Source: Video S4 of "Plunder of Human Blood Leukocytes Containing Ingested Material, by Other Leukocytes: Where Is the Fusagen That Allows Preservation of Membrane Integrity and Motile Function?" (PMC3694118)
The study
The authors feed zymosan particles to white blood cells (monocytes or neutrophils, also called PMN) from anonymous human donors, add further leukocytes from the same donor, and film the live cells in sealed slide preparations by phase-contrast time-lapse videomicroscopy.

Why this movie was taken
It belongs to the experiments in which neutrophils, hardier than monocytes in these preparations, were the cells given zymosan. Neutrophils were incubated with zymosan in 100% autologous plasma for 30 min and washed, and more neutrophils from the same donor were then added. The substrate is glass, the stage is at 33°C and the objective is 40×. There is one panel, in greyscale, with no fluorescent marker. Zymosan appears as round particles, 3–4 µm across, with punctate black centres. The clock at top left runs from 14h:34m:34s to 15h:12m:09s, about 37.6 min. No scale bar is visible in the first and last frames.

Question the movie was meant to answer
How do neutrophils in a mixed population, some carrying zymosan, behave over time, and what becomes of the cells and the particles?

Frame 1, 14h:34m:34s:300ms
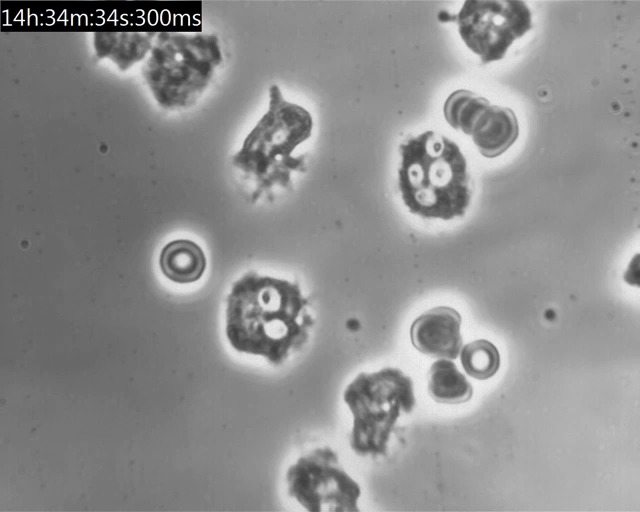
Neutrophils are the blood's fast-crawling phagocytes, and zymosan, a yeast cell-wall preparation, is a strong target for them. In plasma, complement fragments coat the particles. From other work, human neutrophils hold this coat and the β-glucan beneath it mainly through CR3, with antibody receptors helping; they carry little Dectin-1 [PMC3551912]. They wrap actin-driven membrane around each particle and seal it in a phagosome, where granules and the NADPH oxidase deliver their contents. Neutrophils also crawl toward C5a, LTB4 and other signals from sites of complement activation or from activated neighbours. Mixing fed cells with fresh ones asks whether cargo-bearing cells keep crawling, hold their particles or die, and whether newcomers respond to them.

Here the population is already mixed. One neutrophil beside the stacked red cells carries four round, dark-centred particles, and another to its lower left carries about two; their position within the cell outlines suggests they are internalised, though phase contrast alone cannot prove closure. Both cells are compact, with ruffled margins and intact, phase-dark bodies. The others show no obvious zymosan. One is elongated, with a narrow projection at one end and frayed protrusions at the other, the shape of a polarised, probably migrating cell. The smooth discs are contaminating erythrocytes, which serve as passive references.

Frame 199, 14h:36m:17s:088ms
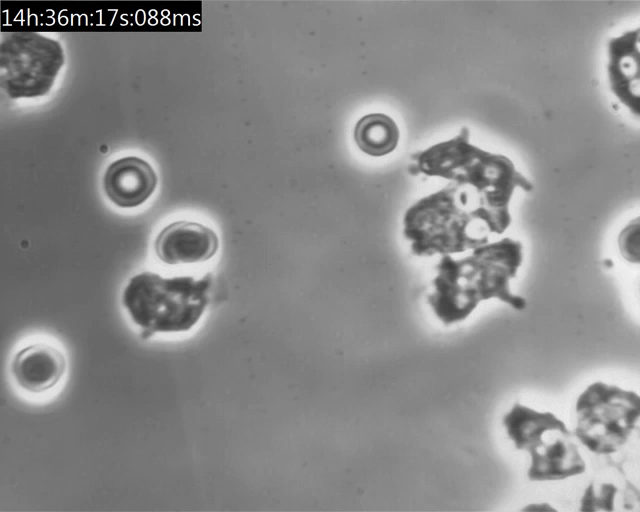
Two neutrophils converge on the two-particle cell from opposite sides. The elongated one was migrating: it crawls with its frayed front leading and its narrow projection trailing as a uropod, at roughly 20 µm/min if the erythrocytes are about 7 µm wide, and makes contact by about 14h:35m:23s. A second, from the lower edge, brushes past a neighbour and, dragging its own tail, reaches the opposite side by 14h:36m:00s. The first arrival then spreads along its target's flank, an arm now lying beside the two particles.

Such oriented approach suggests chemotaxis, with Rac-driven actin at the front and myosin contraction at the rear. The attractant is a guess: LTB4 from the loaded cell, or C5a made at any zymosan still exposed, although washing should have removed much of the complement. Chance meeting remains possible, and the four-particle cell drew no comparable convergence before the field shifted. The particles remain intact and round, with no transfer or lysis evident. The stage moved before this frame, so cells newly in view are not recruits.

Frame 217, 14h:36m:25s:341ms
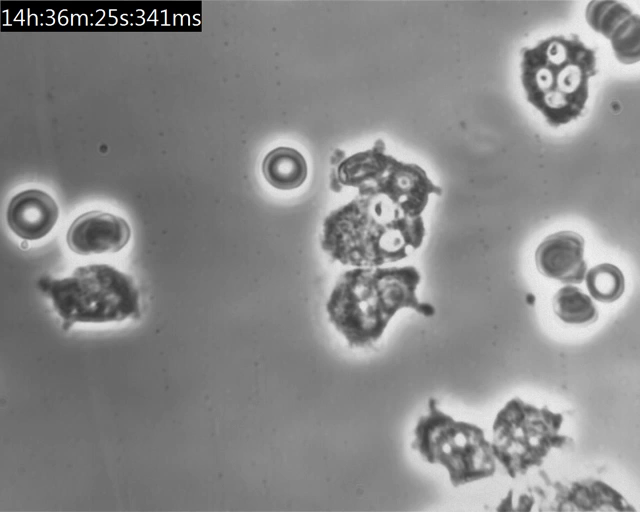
The two neutrophils that reached the two-particle cell hold their contacts rather than crawling on, and both remodel against it. The upper one keeps its body along the target's flank, and its arm beside the particles is now hard to separate from the target's edge. The lower one becomes broader and flatter-faced where they meet, while its knobbed uropod persists. Integrin adhesion with continued local actin assembly would explain this, although no adhesion molecule is visible. Both particles stay with the central cell.

The four-particle neutrophil, back in view after another stage shift, still has no leukocyte attached. Cargo alone therefore does not guarantee recruitment; differing local signals, or simply which cells lie nearby, could explain the contrast. Dark cytoplasm surrounds its particles, strengthening the case for internalisation.

A separate neutrophil pushes a broad bulge toward the neighbouring erythrocytes within about 4 s, without visibly deforming them. With no obvious zymosan target there, this is probably exploratory protrusion.

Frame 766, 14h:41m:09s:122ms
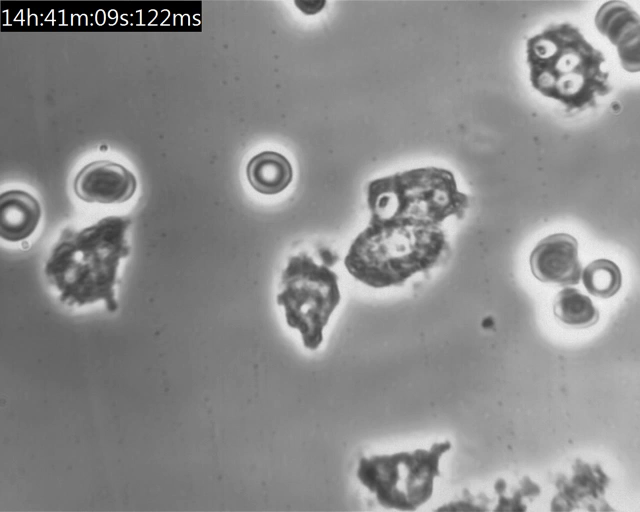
One zymosan particle has passed from the central neutrophil to the upper one. At first both particles lay inside the central cell's outline, with the upper cell's arm along its flank. From about 14h:39m:18s clefts deepen on both sides below the first particle, and by 14h:39m:43s it sits within the upper cell's outline, where it stays; the other remains in its original host. The upper neutrophil may have engulfed a particle held in an unsealed pocket, or pulled it away with some host membrane, gripping it most likely through CR3. Overlapping cells could mimic this while they stay in contact, but the donor stays phase-dark and motile, so lysis is not evident.

The lower neutrophil let go by 14h:36m:41s, after about 45 s of contact; it crawled away, uropod trailing, and is now the one beside the left-hand erythrocytes. The neutrophil originally there brushed the central cell and moved on, while another is now approaching. Visits are frequent but lasting adhesion is selective. The four-particle cell keeps its cargo and remains unattended.

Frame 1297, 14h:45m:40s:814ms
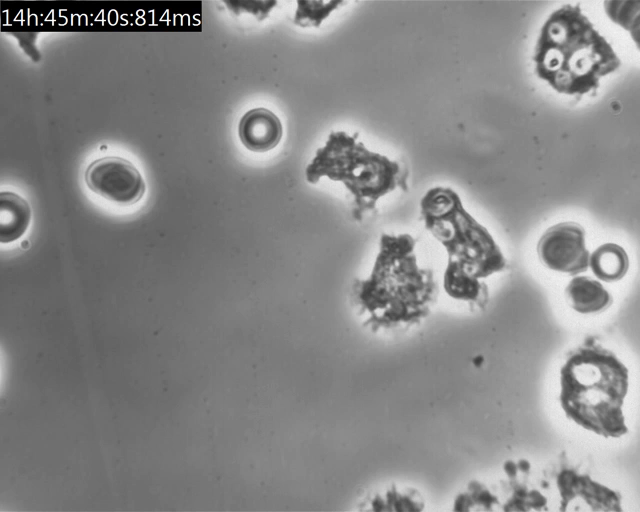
The second zymosan particle has now passed to the upper neutrophil, leaving its former host with no obvious cargo. It moved from the host's interior to the contact by 14h:43m:24s, lay across the junction at 14h:44m:10s, and by 14h:44m:55s clung to the recipient as the cells pulled apart. It now sits beside the first particle, at the recipient's edge, so complete engulfment is uncertain. This clean separation makes overlap an unlikely explanation and strengthens the earlier transfer reading.

The donor may have expelled an incompletely sealed or exocytosed phagosome while the recipient gripped the particle, or the recipient may have torn it away with some donor membrane. Actomyosin pulling as the cells parted would help either route. The donor stays phase-dark and regains polarity, its frayed margin facing away from the recipient, so transfer did not require lysis.

The lower-left neutrophil crawled up past an erythrocyte, then turned its ruffled front toward the pair, consistent with chemotaxis. The four-particle cell keeps its cargo, unattended.

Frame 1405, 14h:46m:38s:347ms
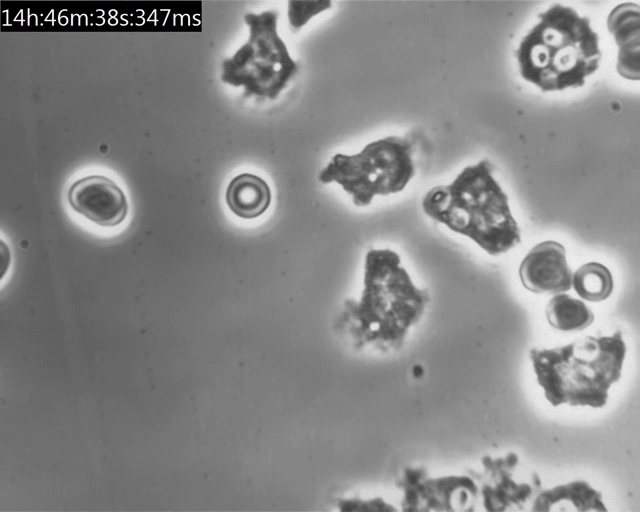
The recipient neutrophil keeps both acquired zymosan particles while it repolarises, so a firm hold on new cargo does not stop it crawling. It sends out a ruffled lamella away from the donor by 14h:45m:57s, draws its old lower lobe into a thin retraction fibre, pulls that in by 14h:46m:26s, then narrows toward the erythrocyte cluster. This is probably Rac-driven actin assembly at a new front, with myosin contraction and integrin release behind. The edge particle rides in a rounded rear bulge with a dark rim around it. That favours engulfment over mere attachment, though closure remains unproven.

The donor stays phase-dark, throwing out frayed lamellae first on one side, then the other, with little net travel, so it still searches without a stable front. The newcomer extends its front past the recipient rather than contacting it, which weakens the idea of strong attraction. Another neutrophil crawls in from above, ruffles leading. The four-particle cell retains its cargo, unattended.

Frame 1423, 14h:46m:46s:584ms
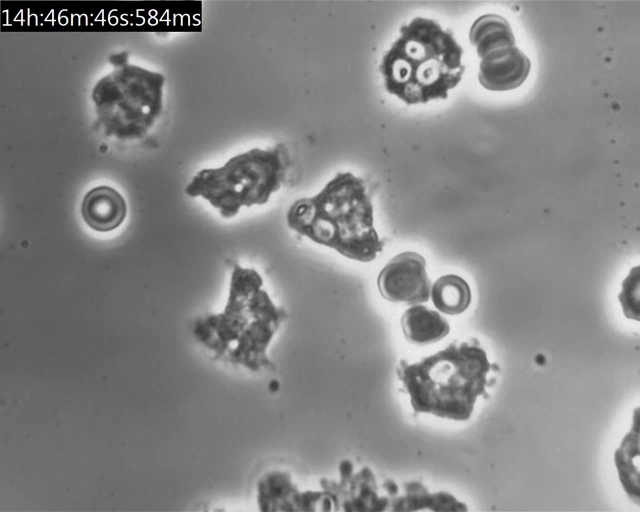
Over these 8 s the neutrophils keep crawling and reshaping without new contacts or particle transfer. Measured against the erythrocytes, the cell arriving from above is fastest, advancing about 4–5 µm (roughly 30–35 µm/min) while its broad trailing neck shrinks to a small knob. This probably reflects actin assembly at the front coupled to myosin-driven retraction of the uropod. The newcomer beside the recipient advances about 2 µm, the recipient only about 1 µm, with both particles still in its rear. The donor condenses one frayed lamella into a dark lobe and extends fine spikes elsewhere, still without a stable front.

The zymosan-bearing neutrophil below the erythrocyte cluster fills in its concave upper margin and grows knobby ruffles. Its particle shifts about 2 µm inward, and dark cytoplasm now separates it from that edge. Local cortical remodelling could carry the phagosome this way, although a small focus change may exaggerate it. The four-particle cell keeps its cargo. Cells newly in view entered by stage movement.

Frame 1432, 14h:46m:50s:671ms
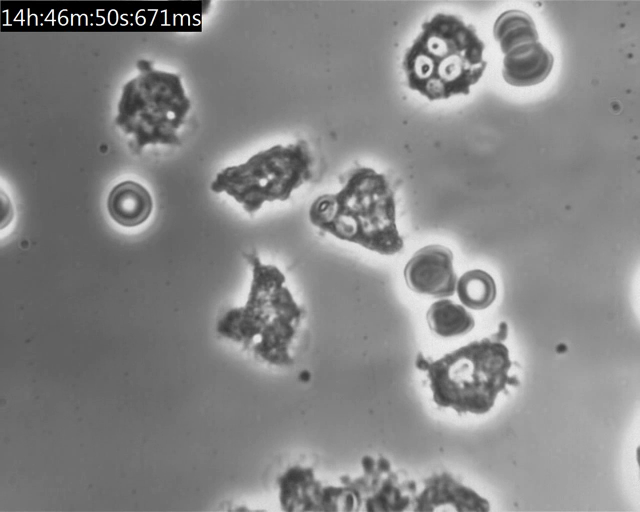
The neutrophil arriving from above is the only cell clearly travelling. It advances about 2 µm in 4 s against the erythrocytes (roughly 30 µm/min), and its small uropod knob keeps pace with the body, so rear retraction is probably still matched to protrusion at the front.

The recipient neutrophil nearly stalls beside the erythrocyte cluster, its leading tip smoothing from a ruffle to a blunt end, and it keeps both particles in its rear. The newcomer beside it also barely advances, without contacting it, and the donor stays phase-dark and unsettled.

The zymosan-bearing neutrophil below the erythrocytes pulls back its upper margin by about 1 µm while knobs project from both upper corners. Its particle moves with the margin, suggesting that cortical flow or contraction carries it rather than independent phagosome transport. The four-particle cell is unchanged, so pauses and reshaping on this scale say nothing yet about cell fate.

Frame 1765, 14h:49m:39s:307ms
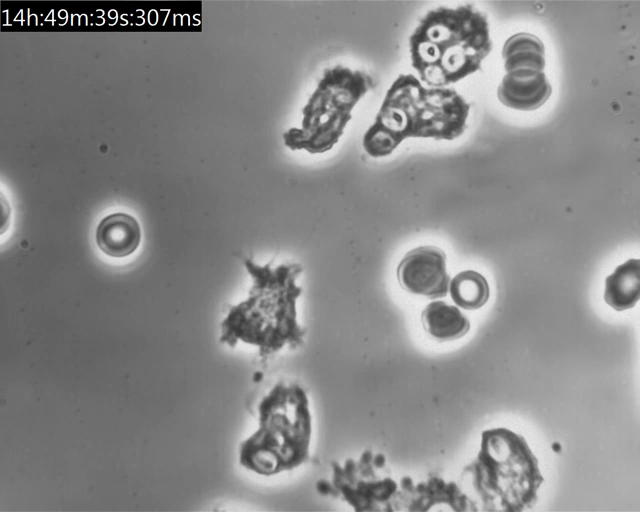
The recipient neutrophil abandons its front toward the erythrocyte cluster, builds a new one, and reaches the four-particle cell by 14h:49m:39s. That cell, unattended until now, keeps all four particles, its lowest one at the contact. Both acquired particles trail in the recipient's rear, one in a rounded knob, probably because actomyosin flow sweeps heavy cargo toward the uropod.

The newcomer pressed along the recipient's particle-bearing flank from about 14h:47m:19s, then parted by 14h:49m:14s with no particle taken. Contact alone is therefore insufficient for transfer; sealed phagosomes may be harder to extract. Its present parallel course could reflect a shared chemoattractant or chance.

The zymosan-bearing cell below the erythrocytes crawls away, particle rearward, and another loaded neutrophil leaves a heavily blebbed, possibly dying cell at the lower edge. The donor stays frayed and nearly stationary.

The neutrophil from above nudged the single erythrocyte several micrometres before leaving, so that erythrocyte is not a fixed reference.

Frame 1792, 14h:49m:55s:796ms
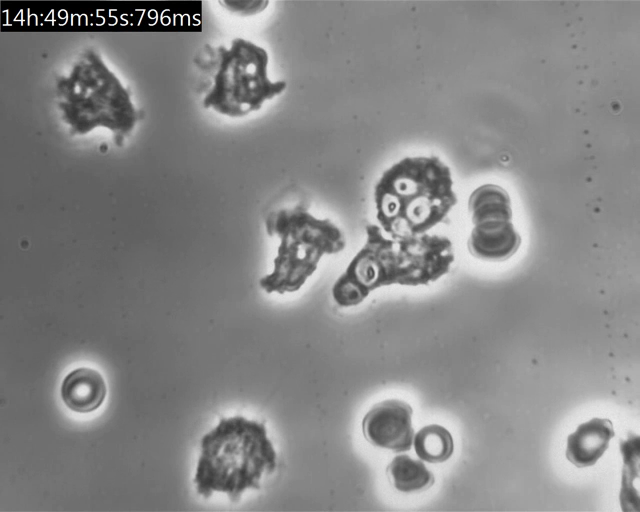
The recipient neutrophil extends along the four-particle cell instead of crawling past it. Against the erythrocytes its broad front gains about 3 µm beneath that cell in 16 s, while its particle-bearing rear barely follows, so protrusion outpaces retraction and the body elongates. Its other upper lobe narrows to a pointed horn, leaving the upper margin as a shallow cup on either side of the four-particle cell's lowest, palest particle. Receptor-guided actin assembly around exposed zymosan or its host's surface could shape this, as could simple moulding to a neighbour. No particle has changed hands, and the four-particle cell holds its place.

The newcomer pulls its tail up by 2–3 µm and spreads its front sideways into a ruffled lamella, still without touching the recipient. The donor withdraws its longest spikes and becomes a rounder cell with short projections, again without travelling; it stays phase-dark, so this looks like lost polarity rather than death.

The neutrophils above came into view by stage movement.

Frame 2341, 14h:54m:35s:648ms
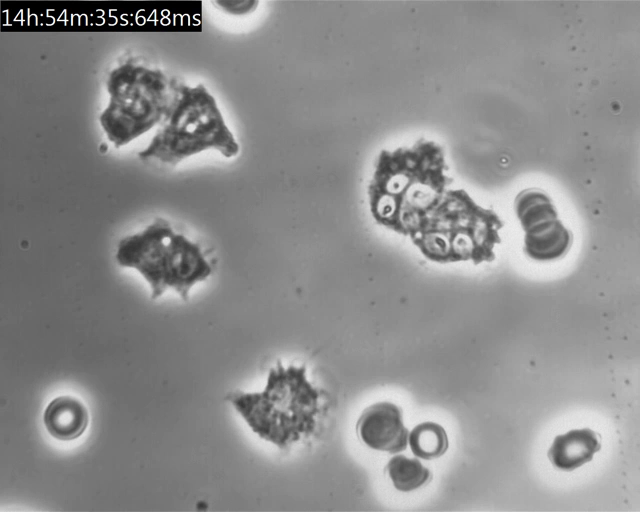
The recipient neutrophil stays engaged with the four-particle cell for almost five minutes, so this is sustained adhesion rather than a passing touch. It first draws its particle-bearing rear up against its neighbour by 14h:51m:30s, then swings its body toward the stacked erythrocytes by 14h:53m:05s, leaving both particles side by side along its lower edge. Integrin adhesion at the contact, with repeated actin protrusion and actomyosin contraction, could produce this pivoting.

No particle has been transferred. When a cleft opens between the cells around 14h:53m:30s, the four-particle cell still holds all four, its palest one nearest the contact but inside its own dark margin. By the end the recipient has spread back against that margin and the border there is blurred. The four-particle cell ends by pushing a ruffled lobe away from the contact, with its cargo toward the recipient. The pull this could create resembles the earlier handover.

The newcomer crawls away, uropod trailing, and meets another neutrophil, so any attraction to the loaded pair is not universal. The donor shifts only several micrometres and survives a brief visit without losing its phase-dark body.

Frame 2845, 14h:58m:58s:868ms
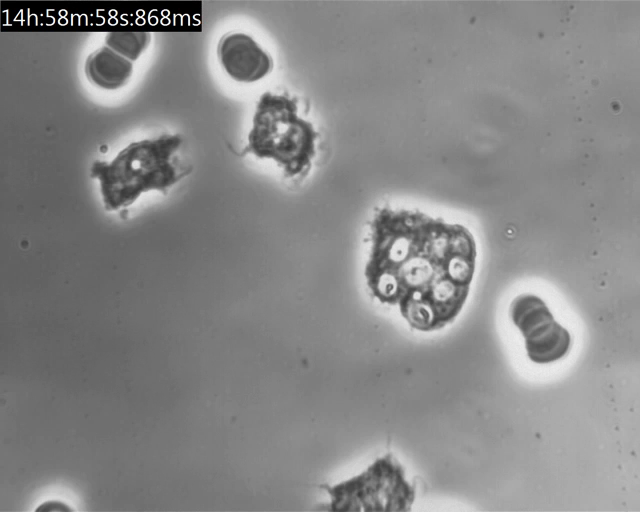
The recipient neutrophil tightens its grip on the four-particle cell and has very probably taken a third particle. By 14h:55m:45s it pushes an arm beneath its neighbour, on the far side of the pale junctional particle. That particle then stands out more brightly among the recipient's own, and by 14h:56m:51s notches open above and below, leaving it on the recipient's side. A second arm swings up the neighbour's flank, and from 14h:57m:40s to 14h:58m:13s clefts from both edges leave three particles on each side. The upper cleft then closes into one compact outline. Receptor-guided actin assembly and strong adhesion could explain this wrapping. The hidden border does not show fusion, and overlap could still confuse ownership until the cells part.

Elsewhere contacts stay brief: a third neutrophil joins the pair at upper left, then crawls away, passing the loaded cells without joining them. The other two separate; one accumulates bright vacuoles that appear to coalesce, perhaps macropinosomes, while staying phase-dark and active.

The donor regains net movement, travelling roughly 14 µm toward the erythrocyte trio, which shifts several micrometres, so losing its cargo did not permanently stop it.

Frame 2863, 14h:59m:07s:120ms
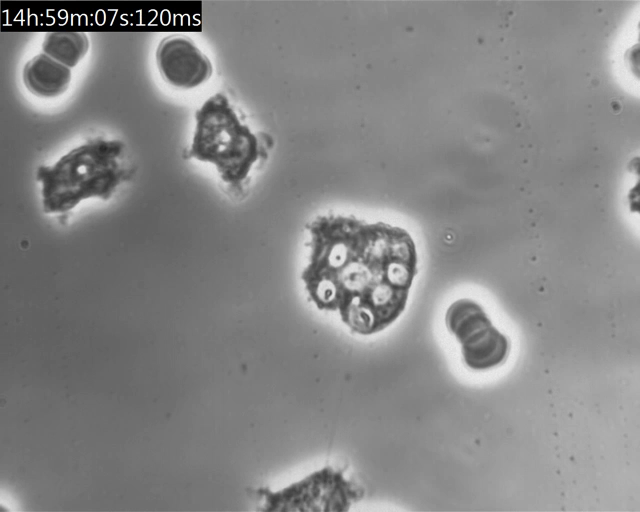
The two loaded neutrophils stay locked in one compact mass, and over these 8 s neither particle transfer nor separation occurs. Their zymosan particles keep almost the same arrangement, as expected if phagosomes are held in place by surrounding cytoplasm and stable adhesion. The side away from the stacked erythrocytes carries fine ruffles and spikes while the opposite margin is smooth, so cortical activity remains uneven. With the internal border hidden again, nothing here adds to the case that the third particle has changed hands.

Nearby, the vacuolated neutrophil below the single erythrocyte remodels without net travel. It shortens a thin side fibre to a knob, draws its upper lobe to a point and raises a curled ruffle on the opposite flank, probably through local actin assembly and contraction. Its bright vacuoles change outline but do not clearly merge. The neutrophil beside it creeps at most 1 µm toward it. Both stay phase-dark, with no sign of lysis. The cell at the far edge entered by stage movement.

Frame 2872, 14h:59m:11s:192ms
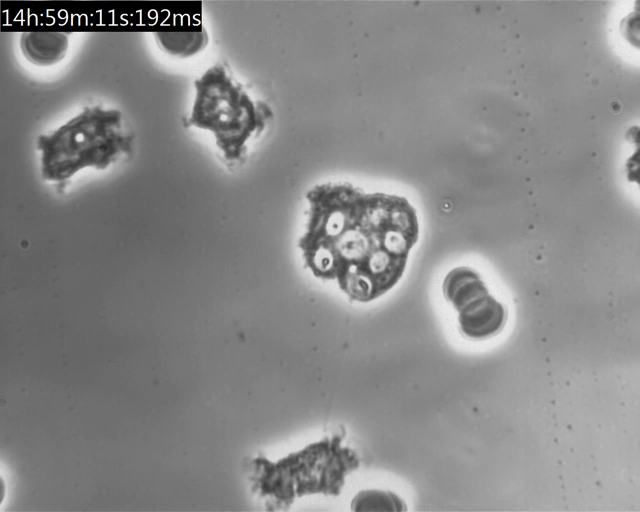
The two loaded neutrophils remain one compact, strongly adherent mass. Their zymosan particles keep the same arrangement, and the shallow notch between the lower lobes neither opens nor closes, so these seconds do not test who owns the third particle. After allowing for stage movement, neither cell gains or loses ground against the stacked erythrocytes.

The vacuolated neutrophil continues remodelling its edge without clear travel. Its curled side ruffle thickens into a darker, frayed knob and its lower lobe narrows, which probably reflects actin-driven ruffling with local contraction over seconds. Its upper bright vacuole dims while the lower becomes a discrete round spot, so no coalescence is supported here. The neighbouring neutrophil's single vacuole also sharpens, so a slight focus change may explain much of this. That neighbour thickens a frayed projection facing the vacuolated cell but makes no contact. Both stay phase-dark with defined margins, so neither shows signs of lysis.

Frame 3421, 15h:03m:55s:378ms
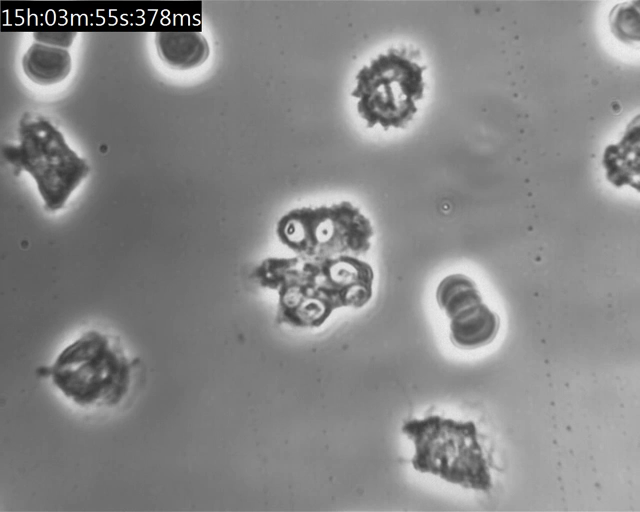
The two loaded neutrophils begin to part, and the split shows a second of the original four-particle cell's zymosan particles going to the recipient. From 15h:01m:31s the large central particle drifts toward the recipient's side. A deep cleft opens on one flank by 15h:02m:20s and another on the opposite flank by about 15h:02m:33s, and by 15h:02m:41s the recipient's margin curves over the particle, a thin dark rim closing round its outer side. Two particles now lie in the ruffled cell and at least four in the other. Receptor-guided membrane spreading, with actomyosin pulling as the cells part, could do this. A pale bridge still joins the cells, so they have not fully separated, and both keep dark, active margins without evident lysis.

The vacuolated neutrophil crawls up to the pair by 15h:00m:45s, skirts it without taking a particle, leaves and rounds up with a spiky rim. Another neutrophil crawls in during the last 50 s, knobbed uropod trailing, roughly toward the pair; chemotaxis is possible but unproven.

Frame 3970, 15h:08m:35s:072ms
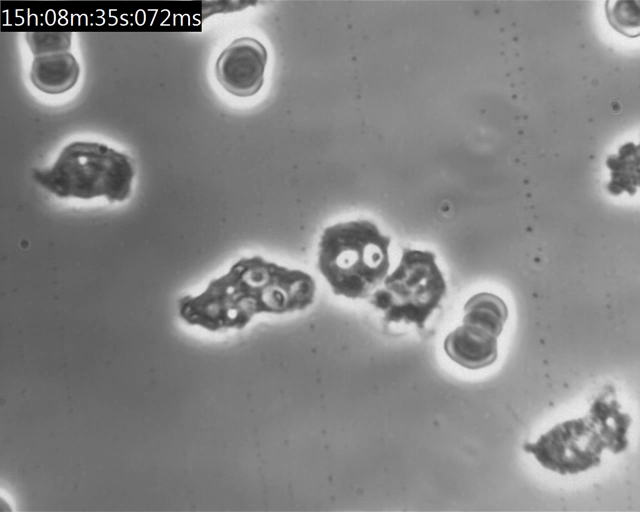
The two loaded neutrophils finish separating, and the clean break supports the reading that the original four-particle cell lost two particles to the recipient. Their pale bridge persists past 15h:05m:25s, when the recipient's large particle lies at the junction, but by 15h:06m:15s the bridge is gone and that particle stays with the recipient. Actomyosin traction probably breaks the last adhesions. The recipient, with at least four particles, stretches away with its frayed front leading and one particle in its blunt rear. The other cell keeps two and rounds up; its particle pair turns as a unit, probably carried by cortical flow. Both remain phase-dark, so handover again did not require lysis.

The vacuolated neutrophil returns, ruffles first, presses along the two-particle cell by 15h:07m:00s and is still beside it without obvious cargo. A second visit suggests local attraction, though chance is possible. The neutrophil with the knobbed uropod passed below the pair and left, weakening my chemotaxis suggestion for it.

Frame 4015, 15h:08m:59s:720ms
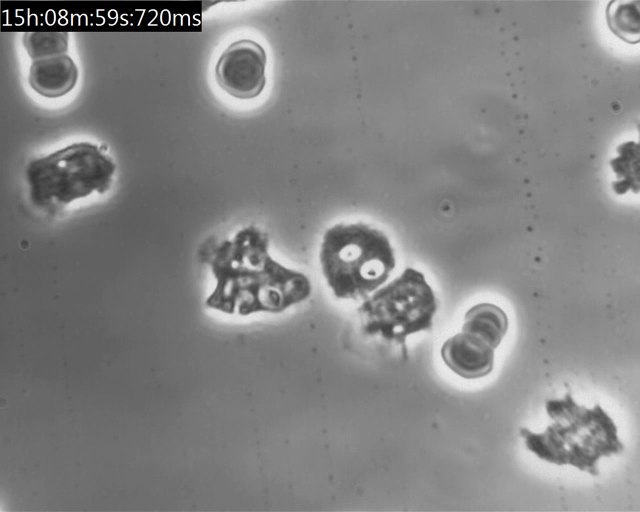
The recipient neutrophil abandons its stretch away from the former host and turns its front by roughly a right angle. A small protrusion rises from its upper margin by 15h:08m:43s and grows into a frayed lobe about 4 µm long, while the old leading end retracts by a similar distance. This is probably competition between fronts: new Rac-driven actin assembly on one side, with actomyosin contraction collapsing the other. The particle-bearing rear hardly moves and no zymosan escapes, so a heavy load still permits rapid repolarisation.

In the two-particle cell, the pair keeps turning as a unit, carrying one particle about 2 µm nearer the vacuolated neutrophil. That visitor slides along its neighbour, flattens its face against it and leaves a thin fibre at its free edge. The contact is now broad, yet no particle has crossed, and particle movement toward it could be simple cortical rotation rather than a pull.

The left-hand neutrophil crawls about 2 µm, its former narrow projection broadening into a frayed front.

